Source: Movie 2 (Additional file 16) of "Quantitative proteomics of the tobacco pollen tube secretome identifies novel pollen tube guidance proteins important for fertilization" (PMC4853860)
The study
The authues catalogue proteins released by tobacco pollen tubes after growth through the pistil, then tag selected candidates with fluorescent proteins and follow where they go in leaf cells, Arabidopsis seedlings and pollen tubes.

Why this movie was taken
NtPsCRP2 is a small cysteine-rich tobacco protein with an N-terminal signal peptide. Here it is fused to GFP (green) and expressed ectopically in Arabidopsis thaliana roots. The live confocal view is a close-up of the junction of two epidermal cells in the root elongation zone; a companion movie shows a wider view. The seedling is probably wild type, but the caption does not say. Red is not explained for this movie; it is probably propidium iodide, used elsewhere in the paper to stain roots. Single panel, 25 frames, no printed clock or scale bar. The text gives 16.7 and 2.7 s per frame for such recordings; the faster rate probably applies here, but this is unsure.

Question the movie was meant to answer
Where is the NtPsCRP2-GFP signal around the cell junction, and how, if at all, does it change over time?

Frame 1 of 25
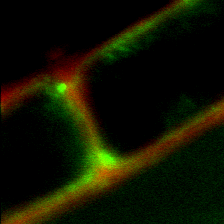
Two elongating root epidermal cells meet end to end at a shared cross wall. In each, a large central vacuole, dark here, presses the cytoplasm into a thin layer against the wall, and turgor stretches that wall as the cell grows. The wall stain, probably propidium iodide, outlines the cross wall and the long side walls. One side wall probably faces the medium, since nothing lies beyond it.

A signal peptide normally sends a protein into the ER, then through the Golgi and in vesicles to the plasma membrane, where it is released into the wall. The movie asks whether NtPsCRP2-GFP takes this route in a foreign cell type, and whether its signal around the junction stays put or moves.

At the start, NtPsCRP2-GFP hugs the cell borders and is strongest at the ends of the cross wall: a compact round body near the outer corner of one cell, and a larger oval body at the inner corner on its neighbour's side, with weaker label tapering from it along the first cell's side. Fine strands under the neighbour's outer wall suggest ER or cytoplasmic strands, so some protein is probably still inside. Where signal overlaps the wall stain, wall and adjacent cytoplasm are too close to separate. GFP also dims in acidic walls and vacuoles, so secreted protein may be under-reported. One frame cannot show movement.

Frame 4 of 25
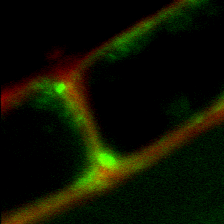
The cytoplasm of both cells is rearranging while the walls stay still, so at least part of the NtPsCRP2-GFP is inside the cells: protein lodged in wall polymer would hardly redistribute within seconds. In the first cell, the labelled haze lining the cross wall thins along the middle and inner stretch and thickens behind the outer corner, and a faint spot appears partway along the cross wall in the latest frame. Under the neighbour's outer wall, the fine strands blur and regroup. Actin-myosin streaming, which carries ER and Golgi through the thin cytoplasm, probably drives this.

The two brightest accumulations stay at their corners. Both could be ER bodies, rod-shaped protein-storing ER domains that are constitutive in Arabidopsis seedlings and roots (PMC3947992). They could equally be clusters of smaller secretory compartments, such as Golgi stacks, held in the corner cytoplasm. Nothing here shows release into the wall.

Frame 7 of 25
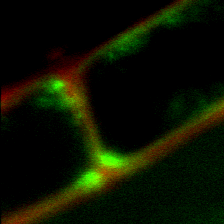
NtPsCRP2-GFP has now gathered on both sides of the inner corner: the first cell's diffuse patch there brightens slightly, spreads again, then becomes a compact bright body in the latest frame. No body travels in along the wall, so it probably streamed in from above or below the focal plane, though local pooling of labelled ER is possible. The stained wall remains as a gap with weaker GFP between this body and the neighbour's, which suggests two separate cytoplasmic stores rather than one pool in the shared wall.

The neighbour's body lengthens along the side wall into a spindle. That shape fits an ER body, but a compartment turning in the optical section would look similar. Meanwhile the first cell's outer-corner body dims, loses its compact outline and shifts slightly away from the cross wall, as labelled strands regroup behind it. These bodies are therefore less firmly held than I suggested. The walls stay still, so streaming remains the likeliest cause; release into the wall is still not shown.

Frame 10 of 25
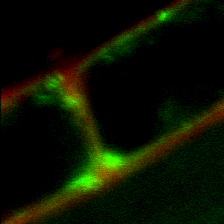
Both cells keep reshaping their NtPsCRP2-GFP stores, and a new one appears in the neighbour: a diffuse patch under its outer wall sharpens step by step into a compact bright body, slipping slightly toward the junction before it settles. The body probably streams into focus there, though local condensation of labelled ER is possible. The patch of labelled cytoplasm nearer the junction thins meanwhile.

At the inner corner, the neighbour's spindle shortens and rounds up, while the first cell's body dims, then brightens again, stretched along the side wall away from the cross wall. Such quick reversals suit a compartment turning in the optical section, or deformable ER, better than a fixed spindle shape, so my shape argument for ER bodies weakens. The first cell's outer-corner body breaks up into fainter spots, and a separate patch persists beside the cross wall.

The stained wall still separates the corner stores, and no signal visibly passes into it, so these changes report traffic inside the cells, not secretion.

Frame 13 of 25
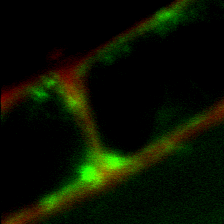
The first cell keeps moving its NtPsCRP2-GFP store. At the inner corner, its elongated body shortens, becomes a bright oval, then in the latest frame a round body set off from the side wall, toward the vacuole. Label in wall polymer could not lift away like this, so the body lies in the cytoplasm. A rod-shaped ER body turning end-on would look round and bright, but pooling of labelled ER would too. The cytoplasm behind it brightens along the side wall, and a second patch appears there only in the latest frame, probably brought in by streaming.

The neighbour's inner-corner body holds its place, while its compact body under the outer wall spreads into a diffuse patch, so compactness is reversible there. Beyond the inner side wall, a faint spot appears and smears along the wall, probably labelled cytoplasm of a third cell rather than protein that has crossed. Secretion is still not shown.

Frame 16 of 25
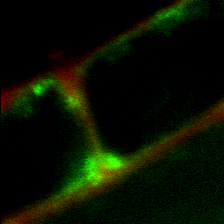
The first cell streams labelled cytoplasm toward the junction, the clearest directed transport so far. The patch that had just appeared along its inner side wall condenses into a compact body, advances in unequal steps of about 7, 14 and 8% of the cell's width per frame, then blurs into a band continuous with the corner store. If the cell is about 15 µm wide, the longest step is about 2 µm: 0.8 µm/s at 2.7 s per frame, close to the mean Golgi speed measured in tobacco leaf cells, 0.72 µm/s (PMC8514473). Actin-myosin streaming probably carries it; fusion and mere overlap cannot be told apart here.

The round corner body meanwhile stretches along the cross wall and breaks into an uneven layer lining the corner. A single rigid ER body should stay rod-shaped, so deformable ER or a regrouping cluster of small compartments seems likelier, although a body leaving focus could reveal weaker label behind it.

At its outer corner, the fainter spots give way to one compact body joined to the corner by a labelled strand, so dispersal there was reversible too. The neighbour's inner-corner body stays anchored, and the third-cell spot fades. The stained wall gains no obvious NtPsCRP2-GFP, leaving secretion unshown.

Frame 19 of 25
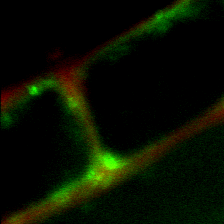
The first cell drains much of its inner-corner NtPsCRP2-GFP store while carrying other label away from the junction along its outer wall. The corner layer shrinks to a small bright spot as faint haze spreads along the cross wall, consistent with labelled cytoplasm moving on or slipping out of focus. A diffuse patch under the outer wall retreats stepwise, and the compact body behind it, nearer the junction, drifts the same way, more slowly. With the earlier inflow along the inner side wall, this suggests one streaming circuit around the vacuole, though no single body has been followed all the way round. Cargo moving at unequal speeds fits intermittent attachment to actin-myosin transport.

Label re-brightens along the inner side wall, either arriving or receding from the corner. The neighbour's inner-corner body rounds up but stays put, as does the spot on the first cell's cross wall, so some stores are retained while others move. The corner signal does not leave a brighter wall behind, so draining gives no evidence of secretion.

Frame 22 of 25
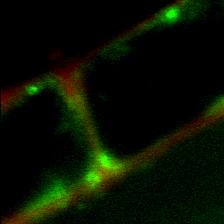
The first cell builds a new NtPsCRP2-GFP store along its inner side wall, while its inner corner only reorganises. The band behind the corner dims, then nearly doubles in total label, lengthens away from the junction and finally bulges into the vacuole, as a thick mass of labelled cytoplasm probably would. The corner remnants merge into a brighter patch, then a compact round body, but the corner's total signal hardly changes, so this is condensation rather than refilling. Haze beside the cross wall edges toward the outer corner, and the patch retreating under the outer wall leaves view. Both motions fit the proposed streaming circuit, but the band's spread away from the corner runs against it, unless label entered from another focal plane.

The neighbour condenses its diffuse outer-wall store into a bright body that creeps away from the junction, while fresh label appears farther along its inner side wall, so it may stream similarly. The third cell shows a small spot of its own beside the shared side wall, probably a labelled compartment.

I called the neighbour's corner body and the cross-wall spot retained, but the first now shrinks into a layer lining the corner and the second fades, so their retention is only temporary. The wall between the corner stores gains no clear signal, leaving secretion unshown.

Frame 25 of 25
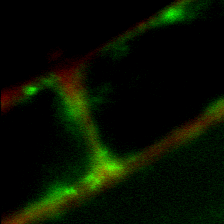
The first cell carries labelled cytoplasm back toward its inner corner. The bulge along its inner side wall flattens within a frame, then a compact NtPsCRP2-GFP body emerges at its leading end and edges toward the corner. This reverses the band's earlier spread away from the junction, so label there advances, pauses and backs up; the proposed one-way circuit remains a guess. The corner body loosens into an uneven layer, while haze beside the cross wall brightens and gathers nearer the outer corner, though no label is seen passing from one to the other. The outer-wall body drifts slightly away from the junction. Focus changes could contribute.

The neighbour shifts its corner store from the cross-wall face toward the inner side wall, leaving weaker label behind. I suggested it might stream similarly, but movement away from the junction along both side walls does not fit one simple loop. A faint patch beside its cross wall is probably cytoplasm entering focus.

The walls stay still and gain no clear signal; their stain has faded by more than half since the start, probably by bleaching, so a greater GFP share in overlaps would not mean secretion. The movie therefore shows mobile intracellular stores, in ER, Golgi or other secretory compartments, probably driven by actin-myosin streaming; it neither shows nor excludes secretion.

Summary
Root epidermal cells keep their cytoplasm as a thin layer between a large vacuole and the wall. Within it, labelled stores of NtPsCRP2-GFP, in secretory compartments that are not identified here, move while the walls stay still; actin-myosin streaming probably carries them. Times assume 2.7 s per frame (about 65 s in total); at 16.7 s per frame the movie would last about 6.7 min.

At the start, the first cell holds a compact body at its outer corner and the neighbour one at the inner corner. By frame 7 (16 s), the first cell has gathered a second store at its inner corner. By frame 13 (32 s) that store is round and lies toward the vacuole, while the outer-corner body has split into weaker spots. Over frames 14–16 (35–41 s) labelled cytoplasm advances along the inner side wall to the junction. The inner-corner store drains by frame 19 (49 s) and does not refill: by frame 22 (57 s) its remnants have condensed, while a larger store builds along the inner side wall, then edges toward the corner by frame 25. The neighbour's corner store lasts longer, then spreads into a layer.

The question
The movie answers this partly. NtPsCRP2-GFP lies mainly in the peripheral cytoplasm on both sides of the junction, concentrated in corner stores and patches along the side walls. Frame 7 shows two stores separated by stained wall, and frame 13 shows one set off toward the vacuole. The signal changes clearly: stores move, condense, disperse and reform, with directed inflow in 14–16. The companion wide view shows epidermal cells with many separate labelled spots and short rods, and its title calls their motion "stop-and-go" cycling. The unequal steps and reversals here fit that.

The movie does not settle whether protein is also in the wall. Weak overlap with the stain is within optical blur, acidic walls may dim GFP, and no release is seen. No wall stretch shows sustained GFP gain over the movie, and the stain fades by more than half, so relatively stronger GFP there is not evidence of arrival. Without organelle markers, the compartment is inferred, and some appearances may be focus changes.

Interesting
1. The inner corner of the first cell gathers label (frames 7–15), loses about 40% of its signal by frame 18, then stays low while label beside it nearly doubles (frames 19–22). Corners may be temporary slow zones where streaming cytoplasm pools. The timing is clear, the cause uncertain. Photoconverting one store and imaging fast z-stacks, with and without latrunculin B, would separate inflow from focus change.

2. Compact stores become diffuse and compact again, in both cells. This suits deformable ER or clusters of small compartments better than single rigid ER bodies, with moderate confidence, since rotation or defocus could contribute. Stop-and-go motion is known from plant Golgi stacks, and in Arabidopsis roots non-ER vesicles were the dominant cargo of myosin XI-K (PMC3432474), so ER should not be assumed. Co-imaging ER and Golgi markers, and expressing the fusion in the *nai1* mutant, which lacks ER bodies in seedlings and roots (PMC3947992), would test it.

3. The third cell, beyond the inner side wall, shows a faint diffuse signal, stronger away from the wall, while the medium and the two main vacuoles read near zero, so uniform camera background is unlikely. In the companion view, deeper cells also glow diffusely in thick cytoplasm around darker vacuoles. Here it could be cytoplasmic GFP, GFP in the vacuole, or autofluorescence; confidence is low. A z-stack, an untransformed control and a tonoplast marker would locate it, and concanamycin A would show whether vacuolar acidity or degradation hides GFP elsewhere.

